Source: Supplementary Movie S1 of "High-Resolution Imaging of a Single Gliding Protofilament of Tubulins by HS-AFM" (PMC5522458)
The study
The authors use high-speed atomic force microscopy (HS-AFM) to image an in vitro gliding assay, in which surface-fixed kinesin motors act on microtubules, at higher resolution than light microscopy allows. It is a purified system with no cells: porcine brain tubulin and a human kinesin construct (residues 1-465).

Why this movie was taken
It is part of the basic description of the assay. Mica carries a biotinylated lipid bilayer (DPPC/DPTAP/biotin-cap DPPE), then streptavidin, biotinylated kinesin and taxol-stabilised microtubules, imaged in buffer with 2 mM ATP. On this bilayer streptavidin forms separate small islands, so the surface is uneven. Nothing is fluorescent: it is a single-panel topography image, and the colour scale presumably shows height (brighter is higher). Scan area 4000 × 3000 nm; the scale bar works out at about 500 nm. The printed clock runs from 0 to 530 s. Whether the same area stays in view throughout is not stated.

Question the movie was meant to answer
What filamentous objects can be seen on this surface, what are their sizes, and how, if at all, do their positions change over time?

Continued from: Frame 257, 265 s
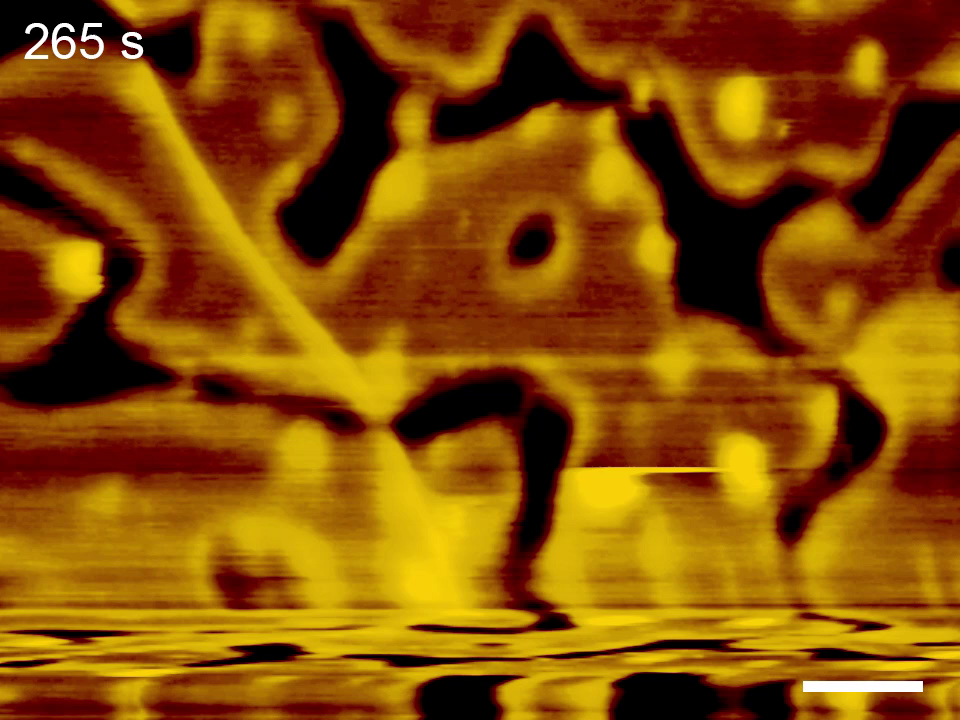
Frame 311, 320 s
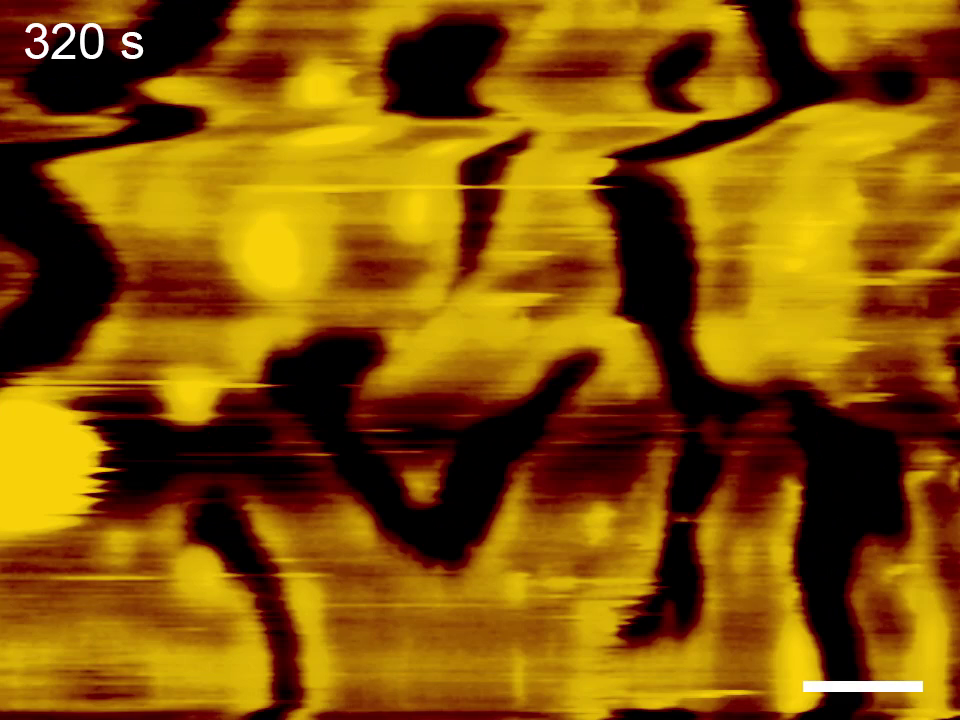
Kinesin probably pulls the large filament out of the area along its own axis, although the filament also thins and splits on the way. At 270 s it is confirmed as one structure about 2.7 µm long that crosses a further channel onto the next island. Its tail has left the last two islands by 280 s, a retreat of about 1.2 µm at roughly 120 nm/s. It then withdraws along the same path at about 40-80 nm/s, leaving only a faint trace by 300 s. The channels it bridged are now open, and the islands drift only about 0.1 µm.

If this is gliding, the trailing end is the plus end. The leading end is out of view, so shortening from one end could look the same. Simple sliding does not explain the narrower profile at 280 s, or the two fine, nearly parallel strands in which the tail ends at 285 s. Protofilaments splitting from a microtubule, or members of a bundle leaving separately, could produce both. The last part stands lower by 295 s, so tubulin is probably being lost too.

After 300 s the scan moves. The new area at 320 s shows no clear filament and cannot be compared.

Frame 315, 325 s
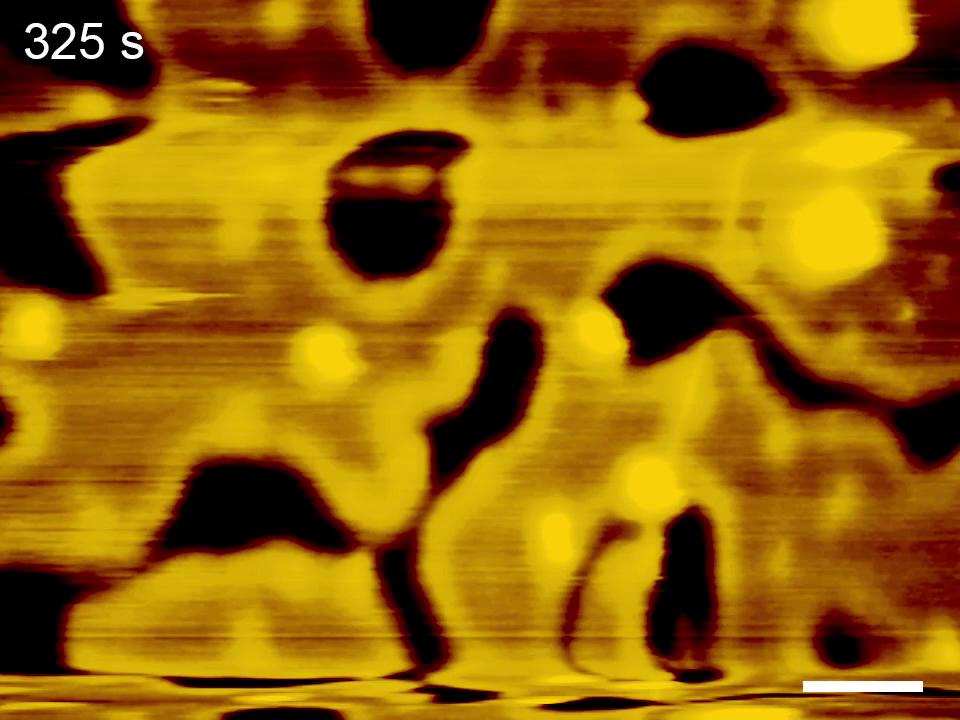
Nothing over these 5 s shows kinesin moving tubulin: no island at 325 s can be matched to one at 320 s, and the compressed strip along one edge shows the probe was still relocating. The new surface is again a motor-bearing sheet, here more continuous and broken by rounded holes and short channels, so a filament would probably meet fewer motor-poor gaps.

The tubulin seen here is sparse and thin. One faint strand runs about 0.6 µm from a mound to the edge of a channel, and a fainter line beyond the channel, next to the large mounds, roughly continues it. They could be one filament about 1.4 µm long. Both barely rise above the island, like the earlier strands taken to be less than a whole microtubule.

A short bar also spans the round hole, but it lies along the scan lines within a band of uneven height tracking, so it may not be tubulin.

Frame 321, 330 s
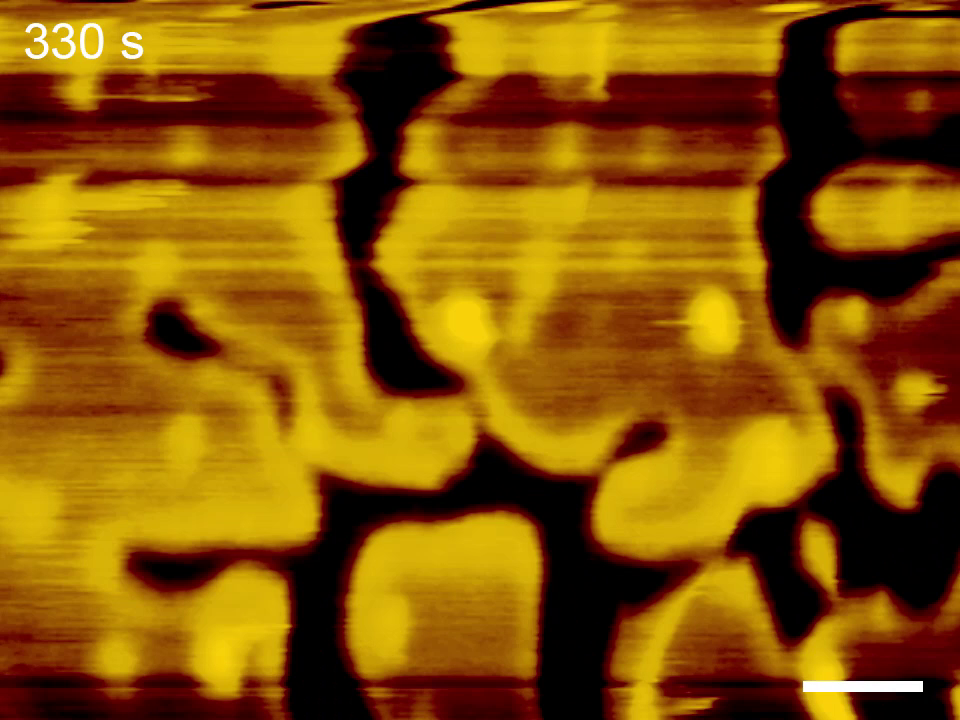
Kinesin activity cannot be judged over this interval. The 325 s surface stays unchanged until it is replaced by islands that do not match it, so the probe has moved again and the faint strand by the mound was lost from view, not seen to glide or detach.

The new motor support is more divided: channels up to about 0.3 µm wide join into a network around a nearly rectangular island. A gliding filament would probably cross more motor-poor gaps here, or lose its grip at island edges.

Possible tubulin is limited to two features. A low, straight band runs at least 0.6 µm across the upper central island and ends near a mound. A narrower arc of similar length curves over the lower right island to its contact with the next. The arc could be a thin, flexible strand held by motors or adsorption, but also a raised island rim; only movement independent of the islands would distinguish them.

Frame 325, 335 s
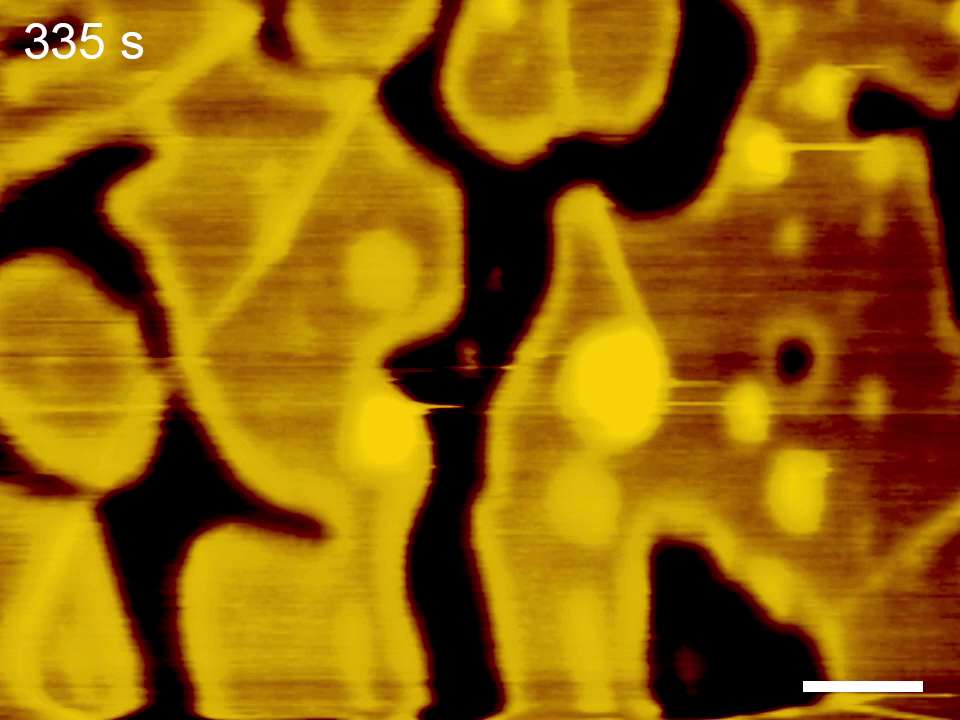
Kinesin has not been seen to move anything here: none of the islands at 335 s can be matched to those at 330 s, so the probe has moved again and the earlier arc can no longer be tested for gliding.

This area holds more thin tubulin. The clearest filament runs about 1.2 µm across the large left-hand island, almost from one channel edge to the other, with a slight bend and thickening midway where a second short piece may lie alongside. A similar band crosses the upper-left corner, and strands of roughly 0.5 µm run from an island tip to the largest mound and over the lower-right island. Their varied directions rule out a scan-line effect and suggest independent landing or transport. All are again low, fitting less than a whole microtubule.

The clearest filament does not visibly bridge a channel, so it probably relies on island-bound motors or adsorption. The faint line splitting the top island could instead be a seam between merged islands.

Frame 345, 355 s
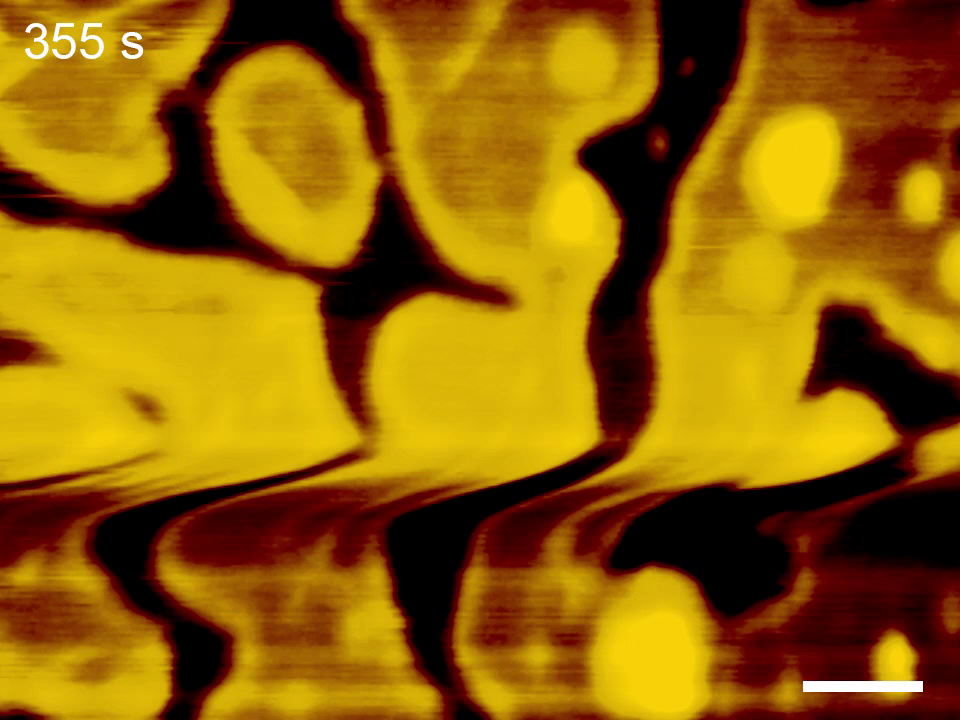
Kinesin may be drawing one thin strand off its island while other tubulin stays put. The strand from the island tip to the largest mound, almost 0.6 µm long, has withdrawn from the mound by 340 s, leaving a stub at the tip, and is gone by 345 s. This retreat of roughly 60 nm/s toward the channel fits slow gliding, but no leading end appears beyond the edge, so disassembly or detachment is also possible.

The long filament on the left-hand island keeps its line through 350 s, so it is probably pinned. A new filament, about 1 µm long, lies across the island below the slit-like channel by 345 s and is still there at 350 s; with no advancing end seen, it could have landed or glided in at over 200 nm/s.

The line dividing the top island no longer does so after 335 s, so it was more likely tubulin than the seam I suggested.

By 355 s the scan has shifted about 1.2 µm. Part of the long filament persists, but the raised, stretched zone hides the newcomer's fate.

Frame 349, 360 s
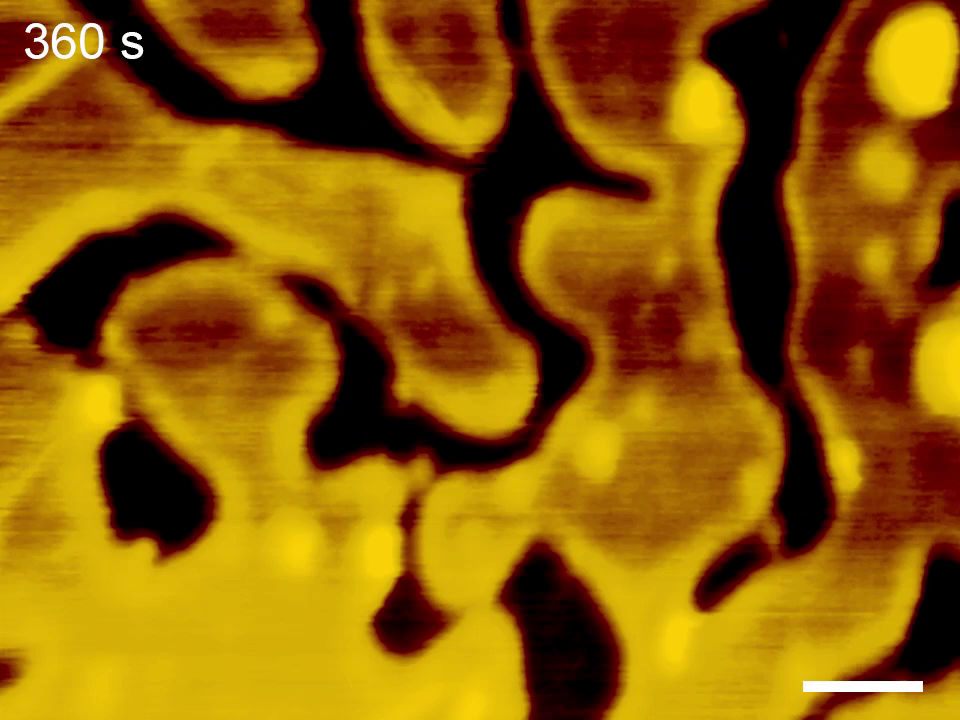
Kinesin transport cannot be timed here, because the scan moved by roughly another 0.7 µm, but the motor-bearing islands came through intact. The oval island, the slit-like channel and the neighbouring mounds reappear in the same arrangement, and the channels that looked sheared at 355 s are now continuous, so the stretching was scan motion and the lipid-streptavidin support did not flow.

The island below the slit can be read again and carries only small mounds. If this is the island where the roughly 1 µm newcomer lay at 350 s, that filament has gliden away, detached or broken down; its departure was hidden, so these cannot be separated.

Tubulin remains elsewhere, probably as thin strands: a straight band of at least 0.4 µm enters at the upper-left corner, and a fainter line of about 0.5 µm leads toward a mound beside the left-hand hole. Both lie in newly exposed area, so neither can be said to have landed or glided in.

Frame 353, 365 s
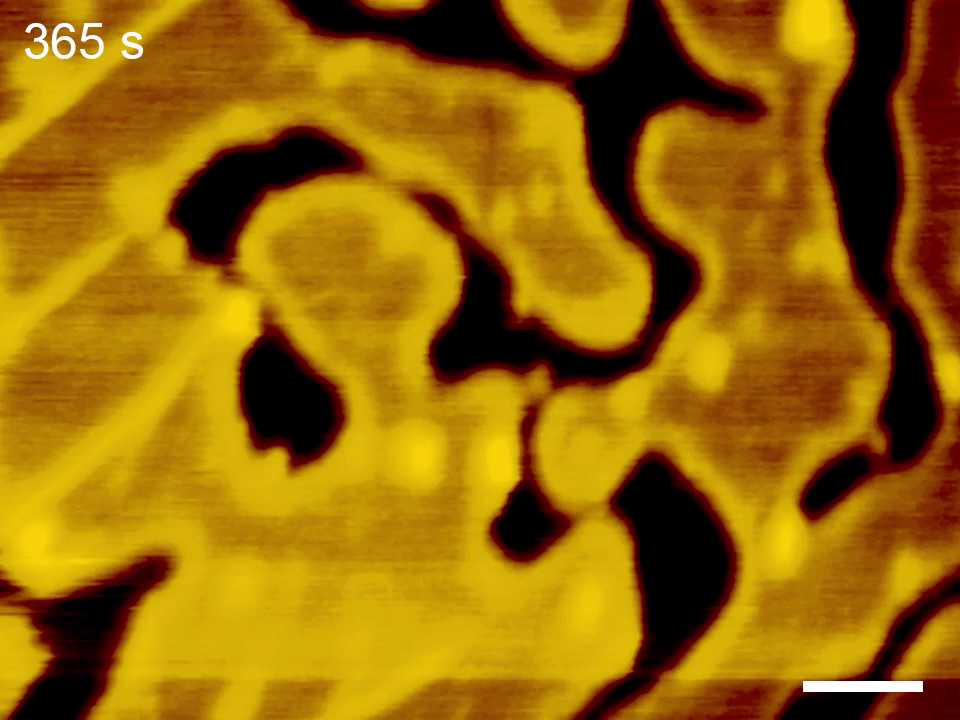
Kinesin's islands hold several thin filaments here, but none is visibly being transported. The scan has moved by about another 0.6 µm, with every island, hole and mound displaced together, so the greater tubulin content comes from newly exposed surface and not from recruitment. The faint line beside the left-hand hole still meets the same mound, and its visible length is now roughly 1.2 µm. At typical kinesin-1 speeds an end there should have cleared the mound within 5 s, so this filament is probably pinned or slow, unless it continues hidden beneath the mound. Its stronger relief may reflect better height tracking, not added tubulin.

The corner band is now at least 1 µm long. A third strand, about 0.7 µm, leads toward the crescent-shaped hole, and short pieces lie along the lower edge. Unlike the earlier mixed orientations, they run nearly parallel, oblique to the scan lines. Flow alignment during landing, or fragments of one splayed bundle, could explain this; shared gliding is unproven.

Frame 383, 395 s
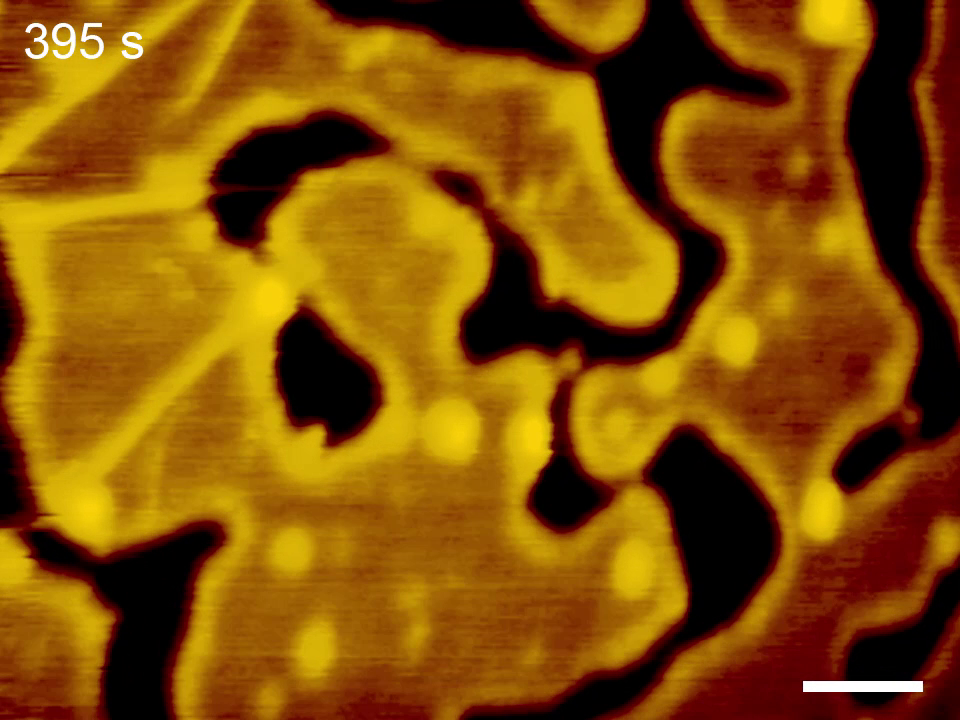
Kinesin is probably driving a filament across the left-hand island, now with an advancing end in view. A strand absent at 370 s enters from the side by 375 s, showing about 0.4 µm, and reaches the rim of the crescent-shaped hole by 380 s: roughly 80 nm/s, well beyond the drift. If this is kinesin-1 gliding, the leading end is the minus end. From 385 s a faint line continues across the hole, possibly the filament bridging a motor-poor gap, though it lies nearly along the scan lines. Another strand extends about 0.5 µm from the upper edge by 395 s, more slowly.

The filament meeting the mound keeps its line, so it is probably pinned. A strand beyond the mound lengthens, changes direction and fades by 395 s, suggesting a flexible free end of the same filament.

The earlier strand toward the crescent is nearly gone by 370 s and the lower-edge pieces by 375 s, through gliding, detachment or breakdown. This mixed behaviour argues against shared gliding.

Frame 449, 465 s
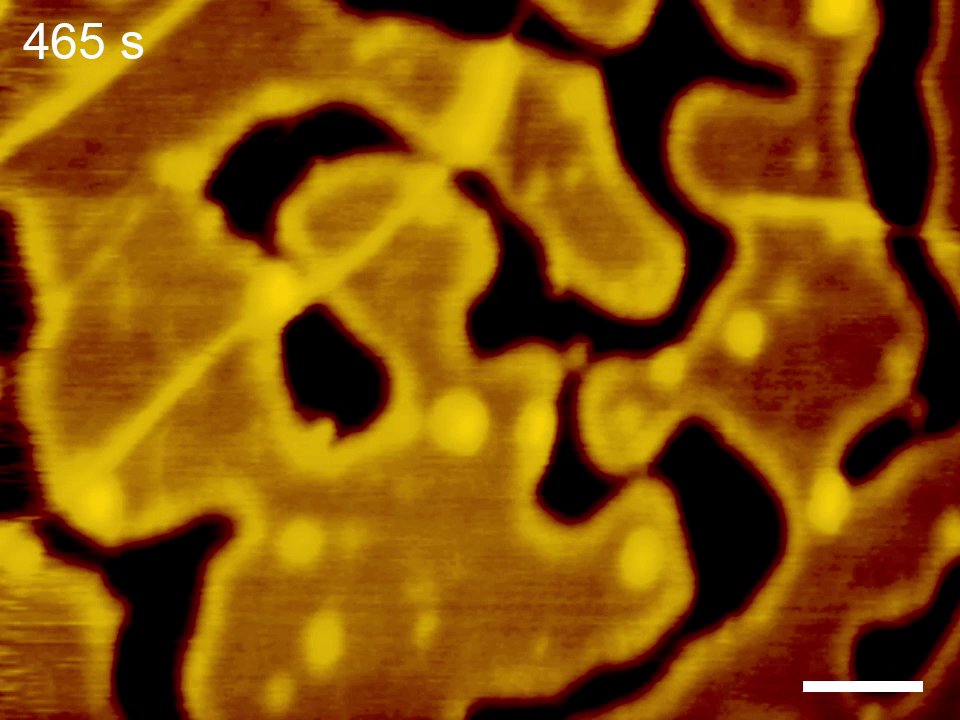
Kinesin now drives several filaments across these islands with both ends in view, the strongest gliding evidence so far, and one of them splits on the way. The strand held at the crescent-shaped hole has crossed it by 405 s and reaches the island's corner by about 420 s. Its rear then clears the left-hand island by 440 s, the hole by 450 s and the corner by 455 s, along the same path at roughly 50-130 nm/s; drift is only tens of nanometres.

The strand from the upper edge creeps to the mound beside the hole, and by 445 s a fine tip bends past it. At 450 s its front is forked: a fainter branch stays behind while the main tip takes a new, straighter line. By 455 s the whole filament, about 1 µm, is in view; by 460 s two thin, nearly parallel strands lie on the left-hand island, and one faint trace is left at 465 s. Protofilaments probably split off as the front changed direction; kinesin gliding is known to split microtubules into mobile protofilament bundles [PMC5175155].

The filament meeting the mound thins by 415 s, then thickens as a new front passes the mound by 430 s and joins the first path by 435-440 s, so a second filament probably followed. The fine branch beyond the junction becomes a broad band from 440 s. A strand crosses from beyond the far-right channel by 455 s and extends at about 40 nm/s.

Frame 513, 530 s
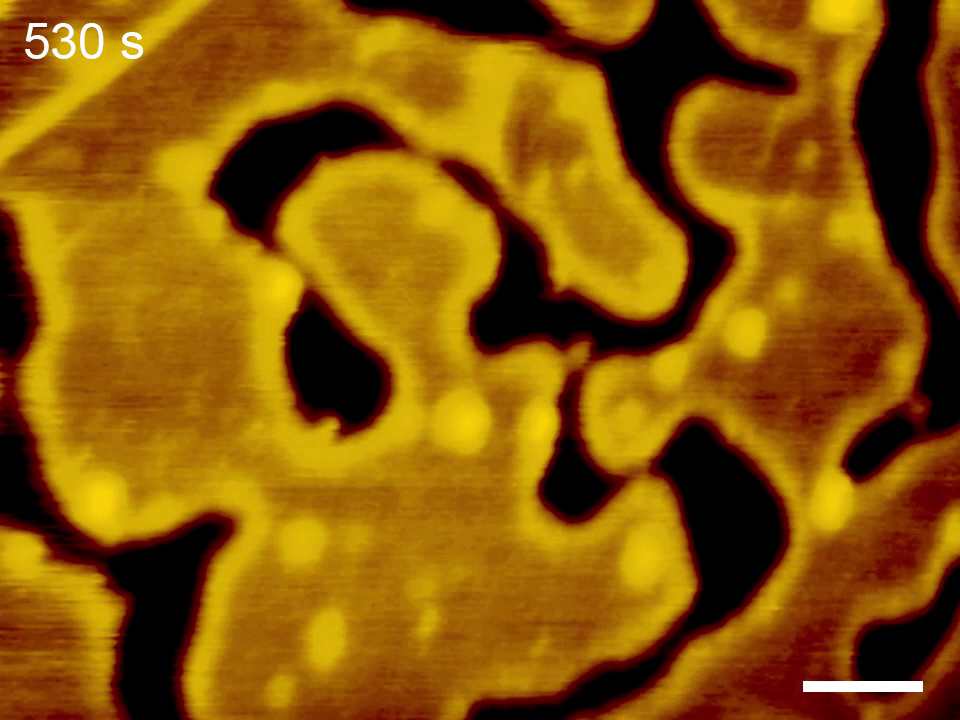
Kinesin probably finishes pulling the long filament across this island and out over the far channel. Until 495 s it still spans both mounds, but bows sideways, as if its rear were being driven while the front was held. Its tail then clears the roughly 1 µm between the mounds by 505 s (at least 100 nm/s), the stretch past the crescent-shaped hole by 520 s, and most of the broad band by 530 s. This rear-to-front order along one path favours gliding over random detachment, although fast shortening from one end could look similar, and no end is seen arriving beyond.

The channels it bridged beside the lower mound and at the far edge reopen, supporting feeding from outside the first island. Whether the band was bundled or splayed remains unresolved.

The faint piece left on the left-hand island by the split filament is gone by about 470 s. The right-hand strand, seen to extend earlier, loses its channel bridge by 470 s and fades nearly in place, so detachment or breakdown now seems likelier than transport. The corner filament keeps its line, perhaps pinned or sliding with its ends out of view. The islands barely move.

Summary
Kinesin-1 is anchored through streptavidin islands on a lipid bilayer. Using ATP, each motor steps toward a microtubule's plus end; because the motor is held, the filament slides instead, minus end leading. The islands stayed intact over 530 s; their wholesale changes were scan relocations.

Tubulin on them behaved variably. From 30 to 50 s, thin strands shortened and sank lower, more like breakdown or detachment than transport. A large filament crossed a channel at 100-105 s after shortening, and another, about 2.7 µm long, withdrew at 270-300 s with a tail of two fine strands. At 155-190 s a filament apparently moved from one island to the next, and at 150-170 and 235-250 s fronts advanced along the finger-shaped island. The best sequence began at 375 s: a filament entered, crossed the crescent-shaped hole and reached the island's corner by about 420 s, its rear leaving the corner by 455 s. Beside it another filament changed direction and split at 445-460 s. A long filament between two mounds cleared from rear to front by 530 s, while a corner filament kept its line.

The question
Largely answered. The surface holds low, thin strands, from about 0.3 µm up to 1.5 µm in visible length, probably protofilaments or small groups of them, and prominent, stiff filaments, up to about 2.7 µm, probably microtubules or bundles. The filaments gliding at 375-450 s stand nearly as tall as the large one at 270 s, so they probably belong to the second class. True widths and protofilament numbers are unresolved, because the tip broadens everything and no height scale is given.

Filaments move along their own axis at roughly 30-130 nm/s, clearest at 375-455 s, where both ends can be followed; faster tail steps, up to about 200 nm/s, occur at 100-105 s. Others stay put, fade or appear abruptly. Without an ATP-free control, kinesin as the driver is inferred.

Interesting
1. Movement was well below typical kinesin-1 gliding, several hundred nm/s. Motor-poor channels are not enough to explain it: in the same paper's movie on a DOPC-based bilayer, where no islands or channels are visible, filaments glide at only about 35 nm/s. Temperature, ionic conditions, adsorption or probe drag remain possible, and 5 s sampling misses fast ones. I am fairly sure of the speeds, not the cause. Vary motor density and scan force, and use light microscopy on the same surface.

2. A gliding filament forked as its front changed direction (445-450 s), and two thinner strands lay on its path by 460 s. The authors' closer view of this area is captioned as protofilaments splitting from a gliding microtubule. Splitting by kinesin into mobile bundles is known [PMC5175155], and kinesin can walk on a single protofilament [PMC3416812]. Confidence is good for the split, moderate for its composition and motor cause. Calibrated height profiles before and after splitting, with and without ATP, would test this.

3. Thin strands were lost despite taxol (30-50 s; split strands by about 470 s; the right-hand strand by 530 s). Thin lattices may be unstable: split bundles elsewhere broke up with a half-life of about 30 s [PMC5175155]. Probe damage or detachment could also explain it. Confidence is low. Compare ATP with a non-hydrolysable analogue at several scan forces, and image the broad band formed where two paths met (440-465 s) at higher magnification.

